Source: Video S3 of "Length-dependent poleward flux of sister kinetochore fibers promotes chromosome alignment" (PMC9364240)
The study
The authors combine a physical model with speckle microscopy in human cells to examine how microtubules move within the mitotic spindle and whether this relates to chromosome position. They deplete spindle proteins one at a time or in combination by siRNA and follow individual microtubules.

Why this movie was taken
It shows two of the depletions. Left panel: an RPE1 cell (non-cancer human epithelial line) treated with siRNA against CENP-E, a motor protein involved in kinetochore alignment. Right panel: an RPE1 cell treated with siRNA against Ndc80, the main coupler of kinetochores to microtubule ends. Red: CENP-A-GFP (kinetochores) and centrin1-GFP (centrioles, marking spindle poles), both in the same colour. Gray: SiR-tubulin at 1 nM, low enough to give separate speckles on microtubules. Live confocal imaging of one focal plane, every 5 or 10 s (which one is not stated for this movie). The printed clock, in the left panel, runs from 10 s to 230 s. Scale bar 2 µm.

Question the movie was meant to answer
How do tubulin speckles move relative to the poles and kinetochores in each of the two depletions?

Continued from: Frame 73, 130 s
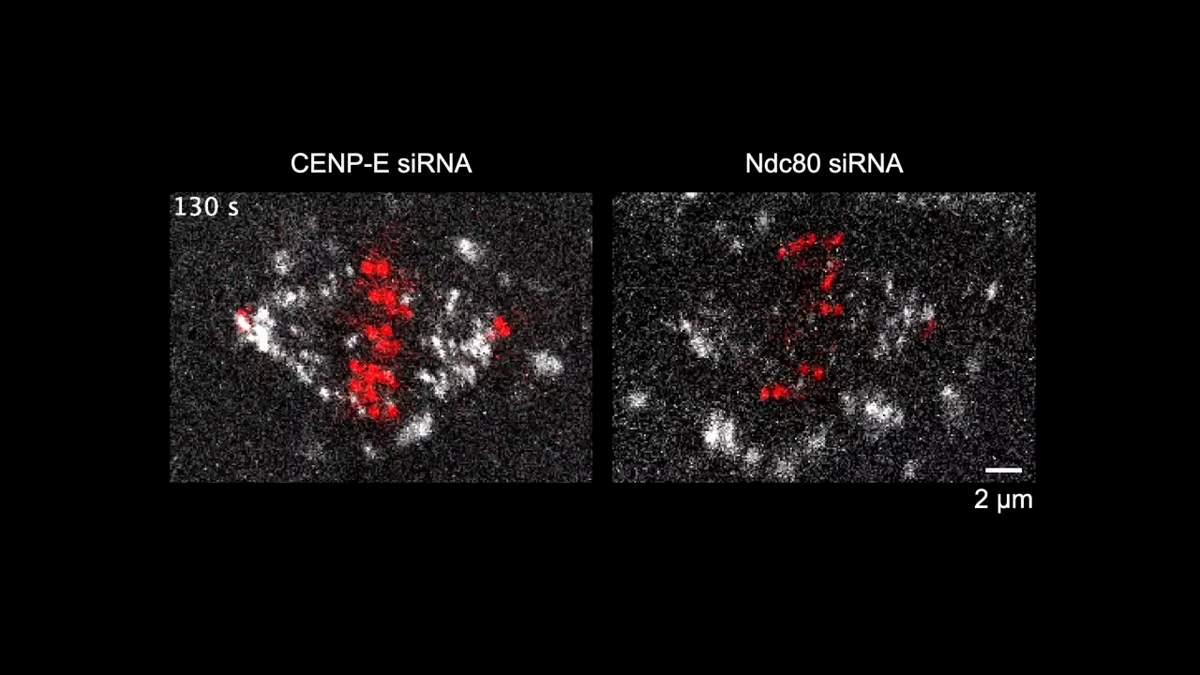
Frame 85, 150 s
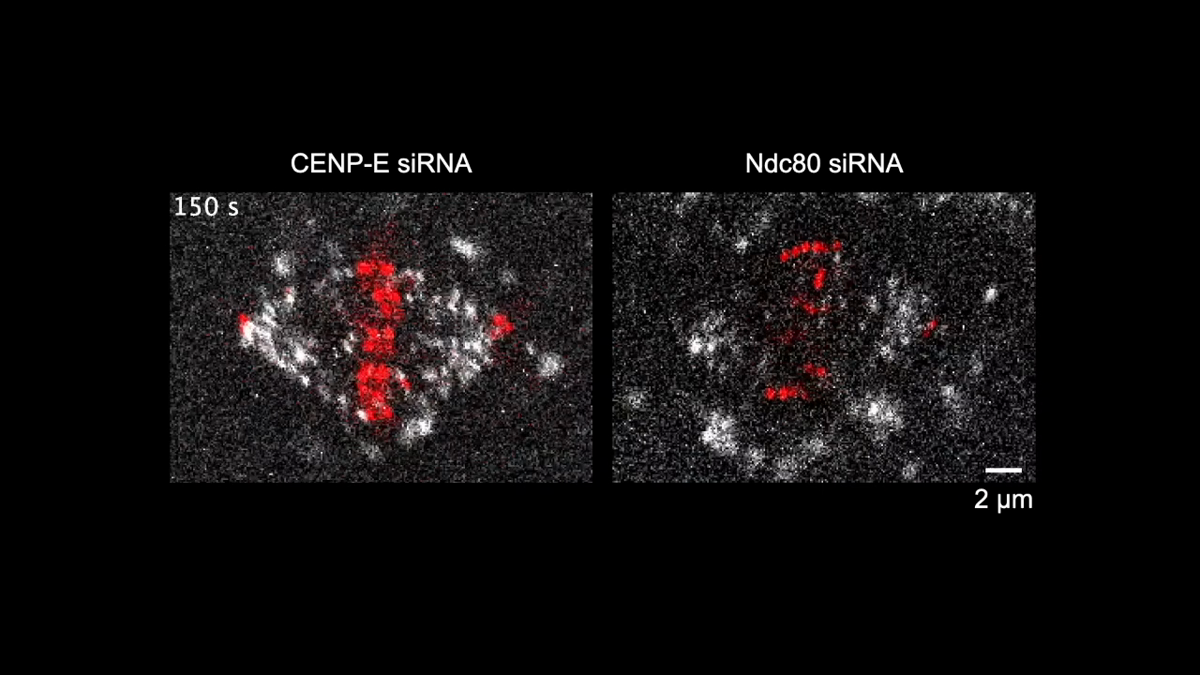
In the CENP-E-depleted cell, kinetochores rearrange within a spindle whose poles move only about 0.3 µm or less. The outermost upper-arm sister pair stretches in two steps from about 0.8 to 1.2 µm as its sisters move apart, which suggests rising opposed pull across that centromere, though rotation into the focal plane would also lengthen it. The off-plate kinetochore and a middle pair shift about 0.4–0.6 µm into line, straightening the plate, while one lower kinetochore moves outward toward the opposite pole. Movement through their own kinetochore fibres probably explains such separate shifts, so these chromosomes can apparently still adjust toward the equator despite CENP-E siRNA, although changing focus could mimic some of it. The arms' speckles cannot be matched reliably over this interval, so flux is not resolved here.

In the Ndc80-depleted cell, the middle pair drifts roughly 0.8 µm toward the fainter pole while dimming, and its neighbour nearer the edge row shifts about 0.5 µm the same way; the lower pair barely moves. The edge row rejoins into one arch, so its earlier split was not a lasting separation. A thin tubulin line near the brighter-centriole pole appears briefly, probably a bundle crossing the focal plane.

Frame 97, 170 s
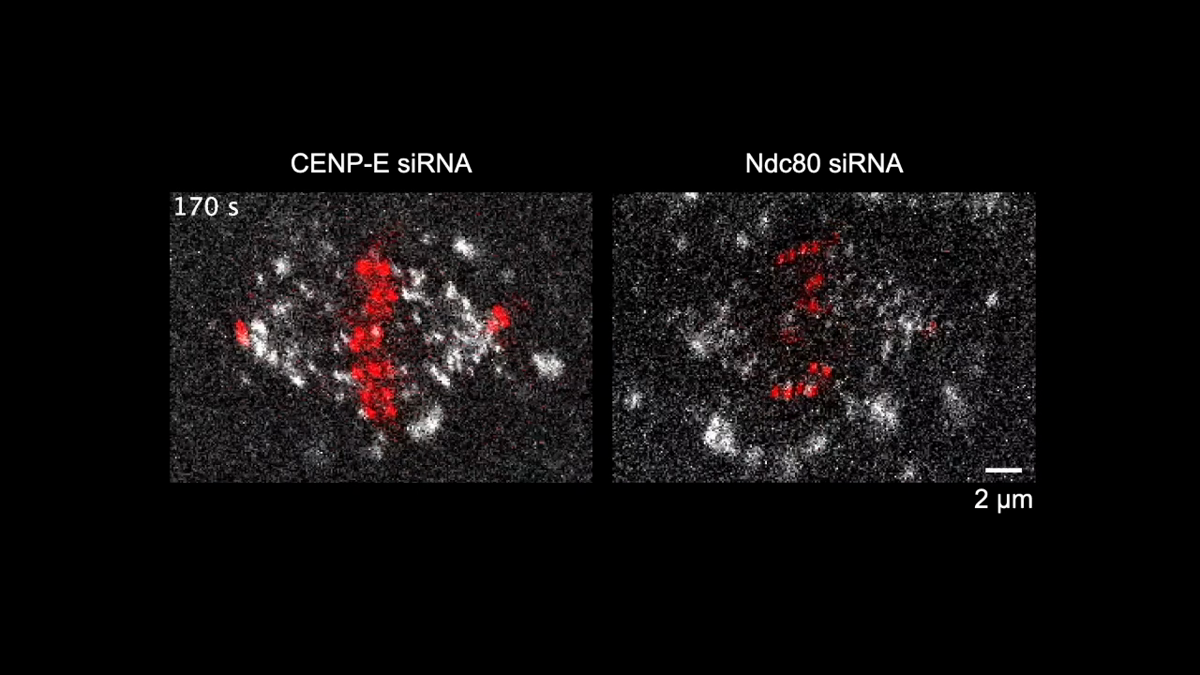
The CENP-E-depleted spindle rocks, turning 2–3° one way by 160 s and then about 6° back the other way by 170 s, its sharpest rigid turn so far. In that second step its poles swing about 0.7–0.8 µm in opposite sideways directions without changing spindle length, while the top sister pair shifts toward the arm-bearing pole and the lowest pair the other way. Such coupling fits linked fibres, and cortical pulling could supply the torque. The top pair stays stretched (1.1–1.2 µm); the kinetochore displaced outward earlier is no longer distinct, having rejoined the plate or left focus. The outermost lower-arm speckle comes about 0.4–0.5 µm closer to its pole in 20 s, plausible for flux and not explained by rotation, but its identity is uncertain because the arms sharpened at 160 s and then fragmented.

In the Ndc80-depleted cell, the lower pair drifts about 0.3 µm toward the brighter-centriole pole while the edge row tilts, again uncoordinated. The bottom group now shows four kinetochores in a row as polar speckles spread and the centriole dims, probably through refocusing.

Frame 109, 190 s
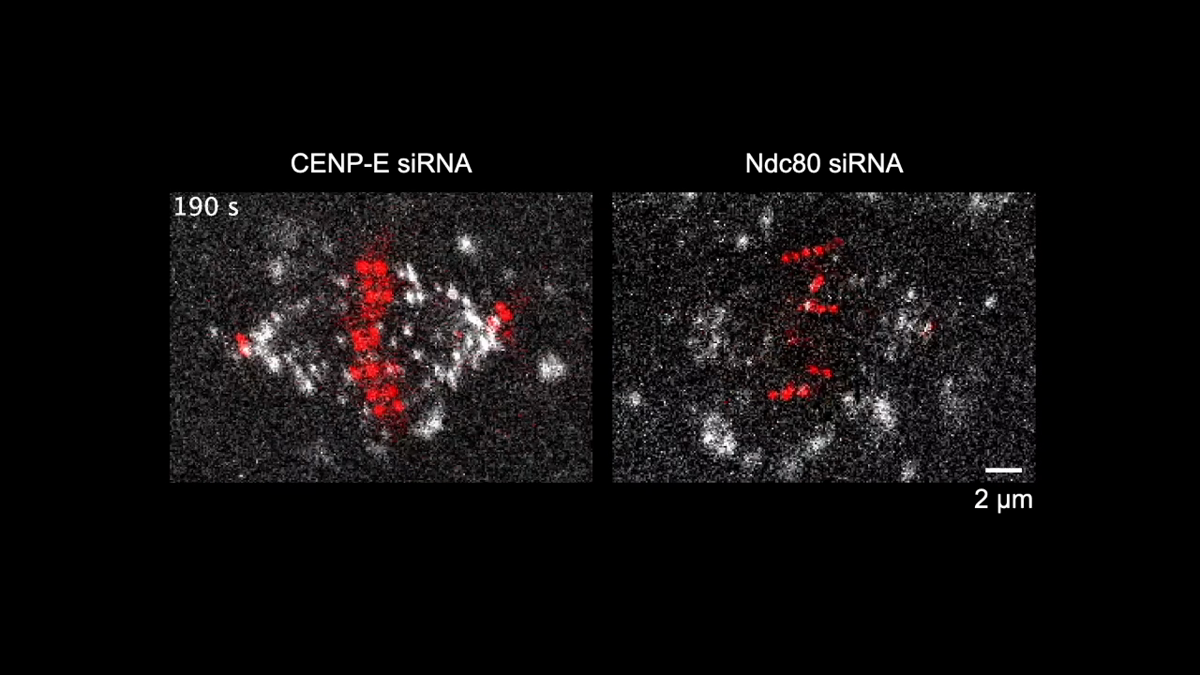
The CENP-E-depleted spindle keeps turning the same way. Its arm-bearing pole swings another 0.7 µm sideways in two steps while the opposite pole hardly moves, tilting the axis by about 3°. The lowest sister pair shifts about 0.4 µm toward the opposite pole, as a coupled turn predicts. The top pair returns to about 1 µm, so its earlier stretch was temporary, from either relaxing tension or tilt. At 180 s speckles line both arms, the lower reaching almost to the lowest pairs, as expected for kinetochore fibres; by 190 s the arms are patchier. A bright lower-arm speckle, if it is the same one, stays about 4 µm from its centriole, so it follows rotation. The poleward shift noted before does not continue, and flux remains unproven.

In the Ndc80-depleted cell, the edge row arches, then straightens, while the middle kinetochores form a short row along the spindle axis early on, through movement or refocusing. The lower groups barely move. Speckles remain mostly near the two poles, still consistent with few stable kinetochore fibres.

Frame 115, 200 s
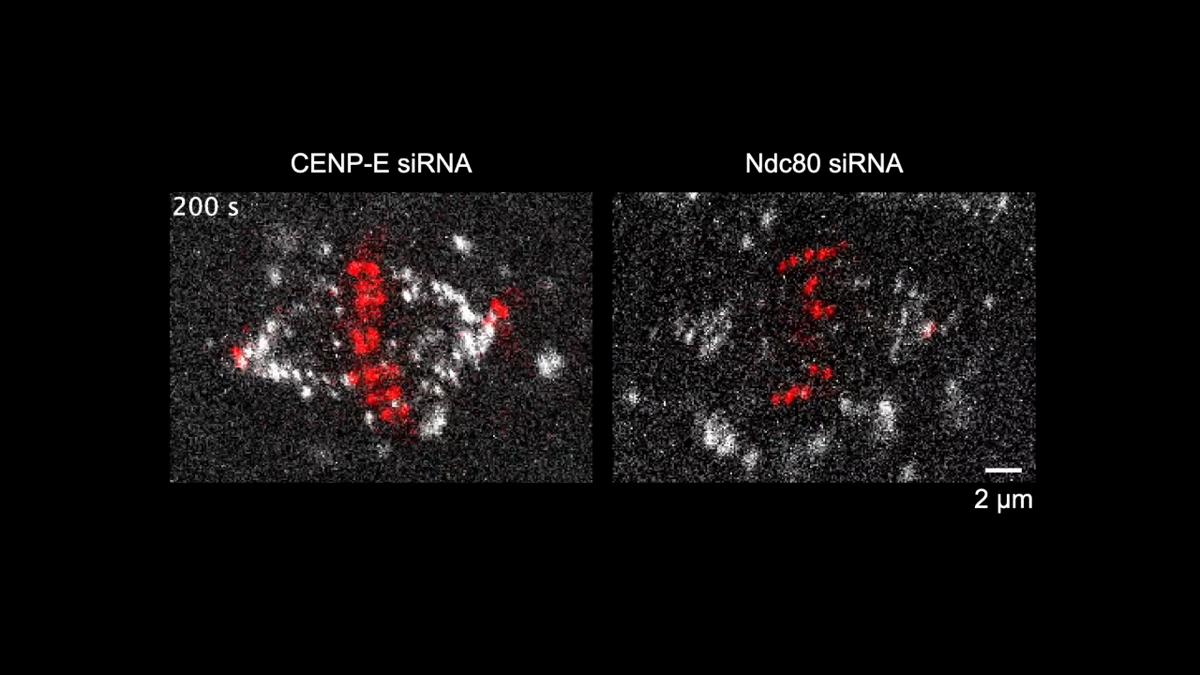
The CENP-E-depleted spindle keeps turning as one connected frame. The arm-bearing pole swings about 0.6 µm and the opposite pole only about 0.2–0.3 µm the other way, tilting the axis another 3–4° with little length change. The top sister pair shifts roughly 0.5 µm toward the arm-bearing pole and the lowest pair about 0.4 µm away, as linked fibres predict; cortical pulling is a possible torque source. The lower arm becomes a chain of separate speckles ending at a lower kinetochore, which sits slightly poleward with its sister spacing near 1 µm, as expected of an end-on kinetochore fibre. The bright lower-arm speckle, if the same one, remains about 4 µm from its centriole, so flux is again undetected over these 10 s.

In the Ndc80-depleted cell, the edge row tilts, one end moving inward about 0.5 µm, and the middle kinetochores regroup while the lower ones barely move. Polar speckles gather into short lines that do not reach kinetochores, consistent with few stable kinetochore fibres, though refocusing may contribute.

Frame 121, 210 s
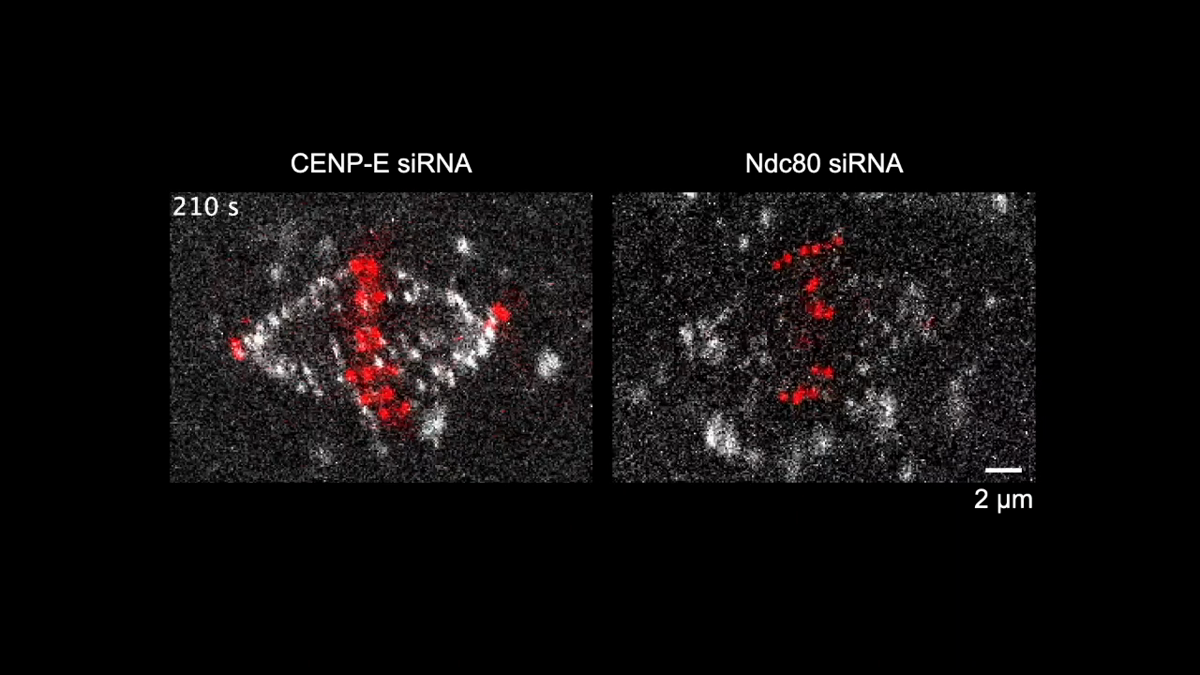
The CENP-E-depleted spindle stops its steady turn and swings back by about 2–3°, its poles moving roughly 0.2–0.4 µm in opposite sideways directions at unchanged length. If cortical pulling supplies the torque, its balance has probably shifted. The upper arm now forms a row of speckles from its pole to the poleward sister of the top pair, as expected for an end-on kinetochore fibre, while the lower arm dims and splays, no longer reaching its kinetochore. This exchange within 10 s suggests that tilt brought one fibre into focus and took the other out, rather than assembly and loss. Speckles cannot be matched across it, so flux is again unmeasured.

In the Ndc80-depleted cell, the edge row shifts about 0.3 µm toward the fainter pole while the lowest group moves similarly the other way and bunches together, again without coordination. The brighter centriole almost vanishes and its speckle lines break up, probably through defocus. A thin bundle from the fainter pole heads toward the edge row but ends short of it.

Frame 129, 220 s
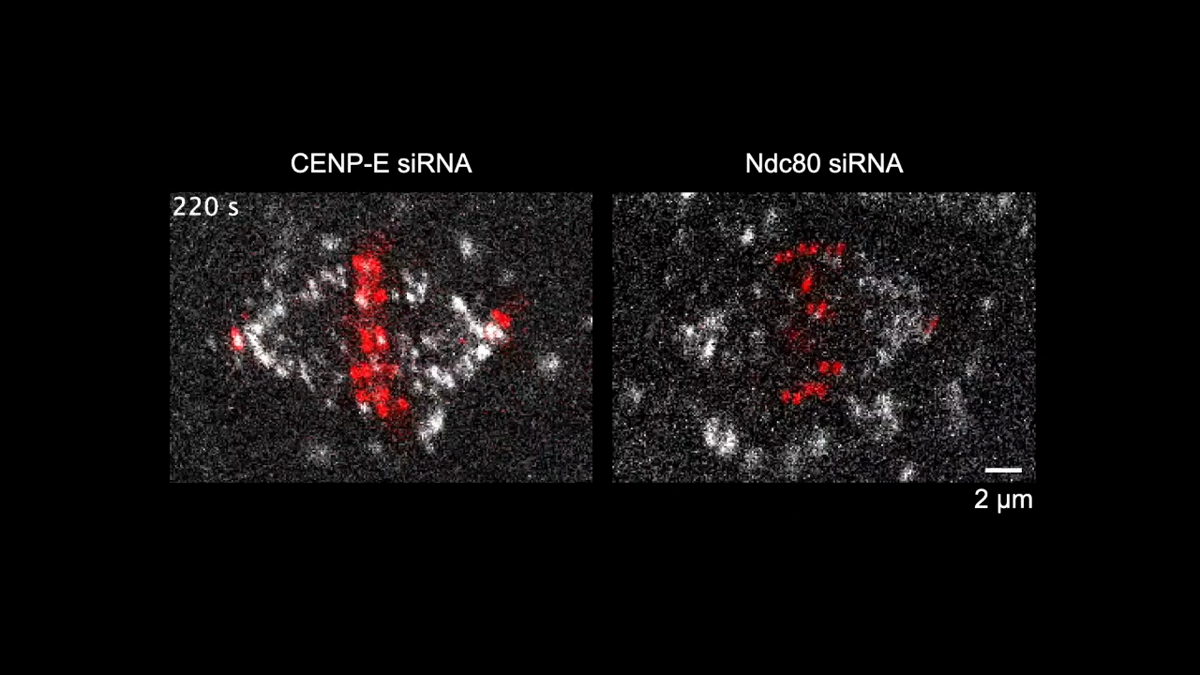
The CENP-E-depleted spindle keeps swinging back, by about another 3°, so its earlier one-way turn has clearly reversed. The arm-bearing pole moves roughly 0.5 µm sideways and the opposite pole about 0.2 µm the other way, at unchanged length. The plate becomes more upright as the most poleward lower kinetochore shifts about 0.25 µm inward, consistent with fibres still coupling plate to poles. Tubulin brightens along the lower arm beside its pole, while the upper arm breaks into separate pole-side and plate-side segments. This exchange again fits changing focus, so flux cannot be read from it.

In the Ndc80-depleted cell, the lower pair moves about 0.5 µm toward the brighter-centriole pole in two same-direction steps, while the middle kinetochores shift slightly the opposite way and the edge row flattens. They therefore remain weakly anchored and uncoordinated. That centriole returns with speckles around it, supporting defocus rather than pole loss before. The thin bundle from the fainter pole is no longer visible, so it was either short-lived or briefly in focus.

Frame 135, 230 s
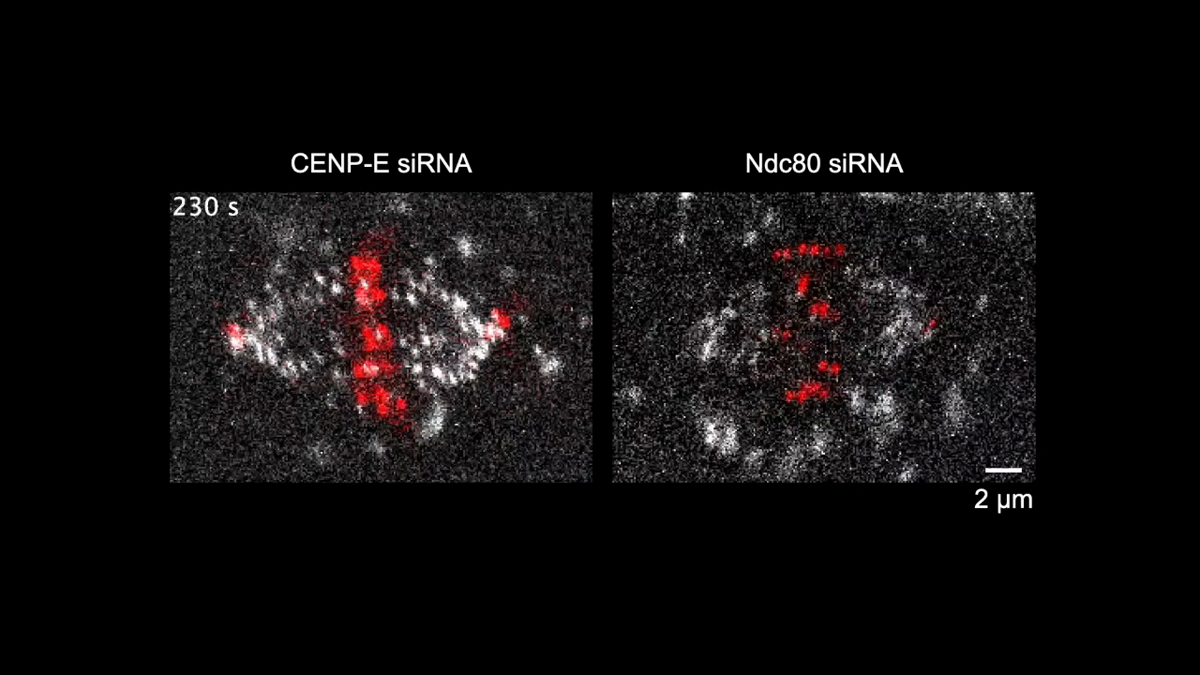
The CENP-E-depleted spindle ends as a coupled bipolar structure, pivoting about 2° further; it is now 0.8–0.9 µm longer in the image than at the start, by true lengthening or by lying flatter in the focal plane. The arm-bearing pole moves roughly 0.3 µm sideways and the opposite pole hardly moves, while the plate's pairs shift by no more than about 0.2 µm. Speckles now line curved strands through much of the opposite half-spindle. Their abrupt filling-in fits refocusing onto existing fibres better than new assembly, and prevents speckle matching over this step. Taken over the whole sequence, however, the speckle pattern in all four arms drifts slowly toward its own pole, by about 0.3 µm/min, as flux predicts.

In the Ndc80-depleted cell, the edge row flattens, the lowest group bunches slightly, and the lower pair stays put after its earlier run. A kinetochore becomes distinct on the fainter-pole side of the middle group, probably by entering focus. Speckles still favour the polar regions, consistent with few stable kinetochore fibres, although they favour the poles in the other cell too. Plate coupling differs clearly between these cells; a comparison of flux needs many speckles tracked relative to the poles.

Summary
A mitotic spindle holds chromosomes between two poles through kinetochore fibres, coupled end-on by Ndc80, while bridging fibres link sister fibres and can slide. Sparse tubulin speckles mark points on these microtubules.

In the CENP-E-depleted cell, most visible kinetochores stayed in a midway plate, many as pairs about 1 µm apart. Speckled arms reached from pole toward plate (clearest at 40–60, 80 and 210 s). Plate and poles pivoted together: after rocking a few degrees, the spindle turned about 6° between 160 and 170 s and another 6° by 200 s, then swung back from 210 s. One pair stretched temporarily to 1.1–1.2 µm (150–170 s). The poles separated by 0.8–0.9 µm, from about 14 to 15 µm, mostly after 100 s; true lengthening and flattening into the focal plane cannot be told apart.

In the Ndc80-depleted cell, kinetochore groups wandered independently. One pair reversed repeatedly during the first 80 s of the printed clock, and the edge row arched, split briefly and flattened. Poles remained about 14 µm apart with speckles concentrated near them. This fits weak attachment, but speckles also thin toward the equator in the CENP-E-depleted cell and in an untreated cell of the same study, so their sparseness alone does not show that kinetochore fibres are few.

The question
The movie answers this partly. In the CENP-E-depleted cell, single 10 s steps are too noisy, because refocusing and pivoting change which speckles are seen. Over the whole sequence the speckle pattern in all four arms drifts toward its own pole, by about 0.3 µm/min (95% range 0.1–0.4), although the poles move apart. Signal that does not move would pull this average down, so it is closer to a lower limit than a flux rate. Single speckles varied: one in the lower arm came about 0.5 µm closer to its pole between 150 and 170 s, then stayed about 4 µm from it until 200 s. In the Ndc80-depleted cell a weaker drift, about 0.03–0.05 µm per image, also points poleward, mainly beside the brighter-centriole pole; its rate is uncertain because that cell's frame interval is not given. Microtubules thus appear to keep moving poleward after either depletion, but kinetochore and bridging microtubules cannot be separated here, and comparing rates needs tracking across many cells.

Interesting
1. Kinetochores in the Ndc80-depleted cell wander but stay within roughly 3 µm of the spindle middle. Residual Ndc80, lateral contacts or chromosome-arm forces could confine them. The confinement is fairly clear; its cause is unknown. Volumetric imaging with measured depletion, chromokinesin loss and Ndc80 rescue would test this.

2. An edge row of kinetochores, about 3.5 µm long, lies along the spindle axis and repeatedly bends. The kinetochores may share a lateral contact with one flexible bundle, or be sister pairs that happen to lie end to end. I am moderately sure of the bending, and unsure of any bundle, since tubulin signal around the row is no higher than beside it. Dense tubulin labelling with PRC1, or electron microscopy, could reveal it.

3. Faint GFP signal persists beside one pole of the CENP-E-depleted cell, and a discrete spot there sharpens at 30 and 50 s, when it nearly matches the centrioles in brightness. Both centrioles of that pole are visible separately, so this is probably a kinetochore of a chromosome that never reached the plate, a known result of blocking CENP-E (PMC8098747). Confidence is moderate, because centrin and CENP-A share a colour and it is mostly out of focus. Separate colours and z-stacks would identify it, and longer imaging would show whether it joins the plate.

